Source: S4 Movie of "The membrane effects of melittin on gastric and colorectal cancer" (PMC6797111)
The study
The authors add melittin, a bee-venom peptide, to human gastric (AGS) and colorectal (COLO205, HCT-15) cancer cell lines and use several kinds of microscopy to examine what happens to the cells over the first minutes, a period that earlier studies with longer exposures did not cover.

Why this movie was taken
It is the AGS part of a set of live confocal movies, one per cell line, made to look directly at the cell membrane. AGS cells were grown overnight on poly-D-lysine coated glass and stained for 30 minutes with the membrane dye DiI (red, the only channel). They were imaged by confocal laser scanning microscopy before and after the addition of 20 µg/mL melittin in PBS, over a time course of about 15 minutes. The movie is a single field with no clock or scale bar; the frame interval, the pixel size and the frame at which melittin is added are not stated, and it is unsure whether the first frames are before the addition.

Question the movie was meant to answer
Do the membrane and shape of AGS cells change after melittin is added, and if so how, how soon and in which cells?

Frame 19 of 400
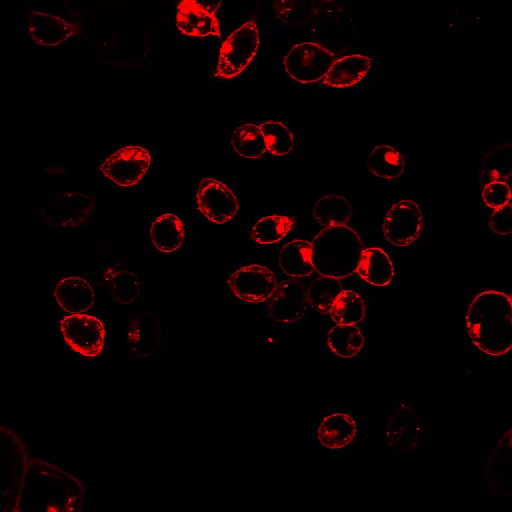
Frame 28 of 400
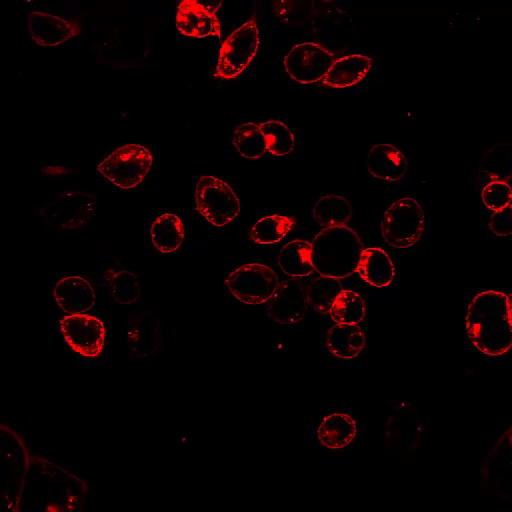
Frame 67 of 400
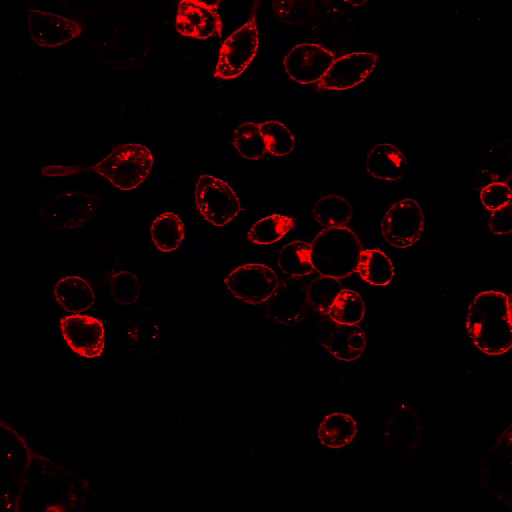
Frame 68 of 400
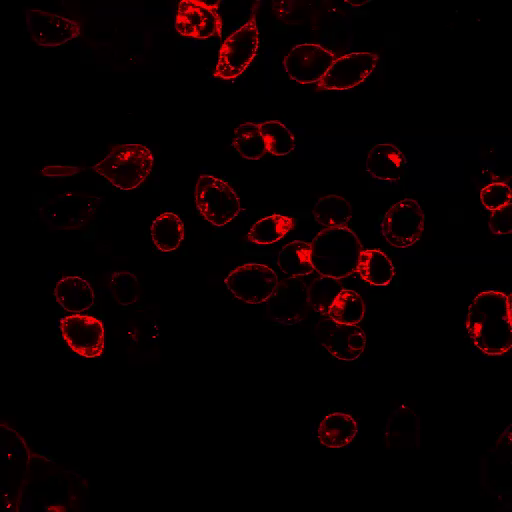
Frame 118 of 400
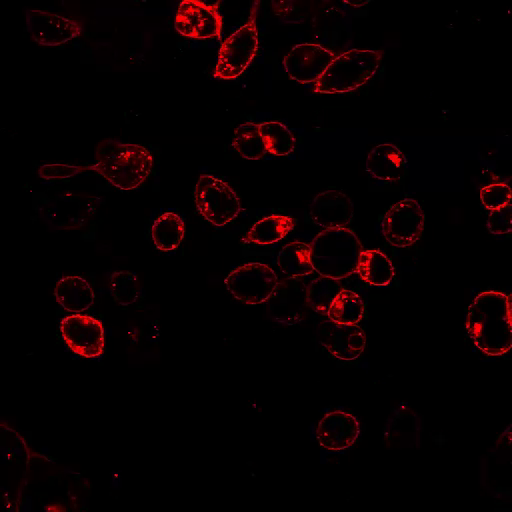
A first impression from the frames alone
Touching AGS cells swell one at a time, in discrete steps spread over nearly the whole movie. Seen: each responding cell widens over a limited run of frames, its rim dims, and it then largely holds its new size. Touching neighbours in the same section stay constant. The bright lower-left cell waits until about frames 149-185 and a low cluster cell until about 388-400, while others respond by frames 19-28. Known: melittin permeabilises bilayers, and ion leak can swell cells. Inference: a step followed by a plateau suggests a threshold in each cell (pore nucleation, failure of volume control, then resealing or run-down of gradients) rather than a graded response to a shared dose. The spread exceeds what simple mixing would seem to give, but the addition frame and frame interval are unstated.

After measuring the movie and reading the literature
Melittin swells neighbouring cancer cells at different times
In one melittin bath, 11 of 24 tracked stomach cancer cells swelled early, 6 swelled later over the following minutes, and 4 showed no clear step and kept their insides moving to the end of the film; some late cells were touching cells that had already swollen.

Melittin should open membranes, let salt and water in and swell cells. Do AGS cells in one bath do this together? No, but the spread is less even than the first reader wrote, and its cause cannot be tested here: there is no PBS-only film, no z-stack and no dye that reports leakage.

Of 24 cells outlined through 400 frames, 11 swell by frame 40, 6 later, 4 show no clear step, one dims and stops without widening, and two could not be classed. The late ones include the bright lower-left cell at frame 161 and a low cluster cell at 395. Of the 17 that swell, 11 do so abruptly, in 20 frames or fewer; 5 are slow and one could not be fitted. Of five touching pairs with usable times, three are more than 100 frames apart, one about 40 and one only 12. Matching Fig 4A by eye suggests 2.25 s per frame, so roughly half a minute to nearly 15 minutes.

Interior flicker falls to 17% or less in 16 of the 17 swelling cells; the exception swells just before the film ends. It stays at 34-73% in the four without a clear step. This suggests that holdouts are not yet dead. But the stop lags swelling by a median of about 32 frames, the codec exaggerates stillness, and a codec-free check did not separate moving from still cells. Interior dimming is strong in only 12 of 17. A focus jolt at frames 4-6 explains the large sphere's apparent growth.

A burst plus a tail fits the onsets better than one waiting time, but on 21 cells, three with poor onsets. Touching cells were not more alike than chance; that test is too weak to show independence. I think abrupt barrier failure at a cell-specific time is likely (about 75%). Thresholds, pore nucleation and resealing are untested.

By eye, S1 shows one touching AGS pair far apart in time, and S2 shows COLO205 cells turning pale one by one with dark holdouts. S6 shows no clear steps and S5 cannot be used.

The paper follows one AGS cell and prints mixed COLO205 states in Fig 2B without comment. Its Live/Dead values, 1% viable at 1 min and 0% at 15 min, go against living holdouts, although staining took 45 min. The nearest paper opened follows melittin on single red cells. What is left as new is small: per-cell swelling times in one field.

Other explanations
1. Uneven delivery (~20% as cause of spread): may widen the early burst; clusL and clusFaint, which touch, are only 12 frames apart. Against: 3 of 5 usable touching pairs are >100 frames apart.
2. Light, DiI or PBS stress (~15% as cause of the spread): no control. Partly against: S1 and S2 stagger without DiI; rim brightness does not predict onset (rho 0.26, p=0.24).
3. Already permeable cells that swell only when the cortex fails (~15%, rival to barrier failure): fits the paper's 1% viable AGS at 1 min and 0% at 15 min, which disagree with 4 of 24 cells still moving at the end here. Against: late cells keep moving before their step. The assay included 45 min of staining.
4. Focus, flattening or lifting (~5%): real at fr 4-6; later steps are local, but no z-stack.
5. Codec (<3%): exaggerates stillness and blurs arrest times; many early arrests (fr 48-64) sit just before keyframe 68. LL-bright and bright low steps are far from keyframes.

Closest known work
Nearest opened: PMC5571175 (passages read): melittin on individual red cells, with one cell's haemoglobin leak followed in real time at constant shape. Same: single-cell view. Differs: no onset distribution in the passages read, red cells, lower dose.
PMC6797111 (source, passages read): same movie, swelling and blebbing described; cell-to-cell timing of AGS not.
PMC3705284 (passages read): melittin on individual giant liposomes; lipid only.
PMC5596576 (passages read): melittin lysis of macrophages by Yo-Pro plate reader; averages.
Search results only, not opened: PMC6298785 (LL37, uneven uptake in E. coli), PMC5509375 (LL-37 timing in E. coli), PMC13420454 (abrupt arrest in E. coli).
Left as new: per-cell swelling times, with touching cells minutes apart, for melittin on AGS cells in one confocal field.

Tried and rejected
Neighbour test: 7 pairs, p=0.92 for likeness, but 3 pairs use the unreliable clus18 time, so it shows no likeness and proves no independence. Rim brightness as predictor: no (rho 0.26). Keyframe interior correlation as a codec-free motion test: overlaps between moving cells (e.g. spindle 0.91, clus18 0.87) and still cells, so it does not confirm arrest. The bright low cell's activity falls from ~fr 333, before its step at 393. LLsmall loses flicker at fr 243 without a step. S2 dark-object count 357 to 239 is not a cell count (drift, mergers). S5 and S6 by eye only.

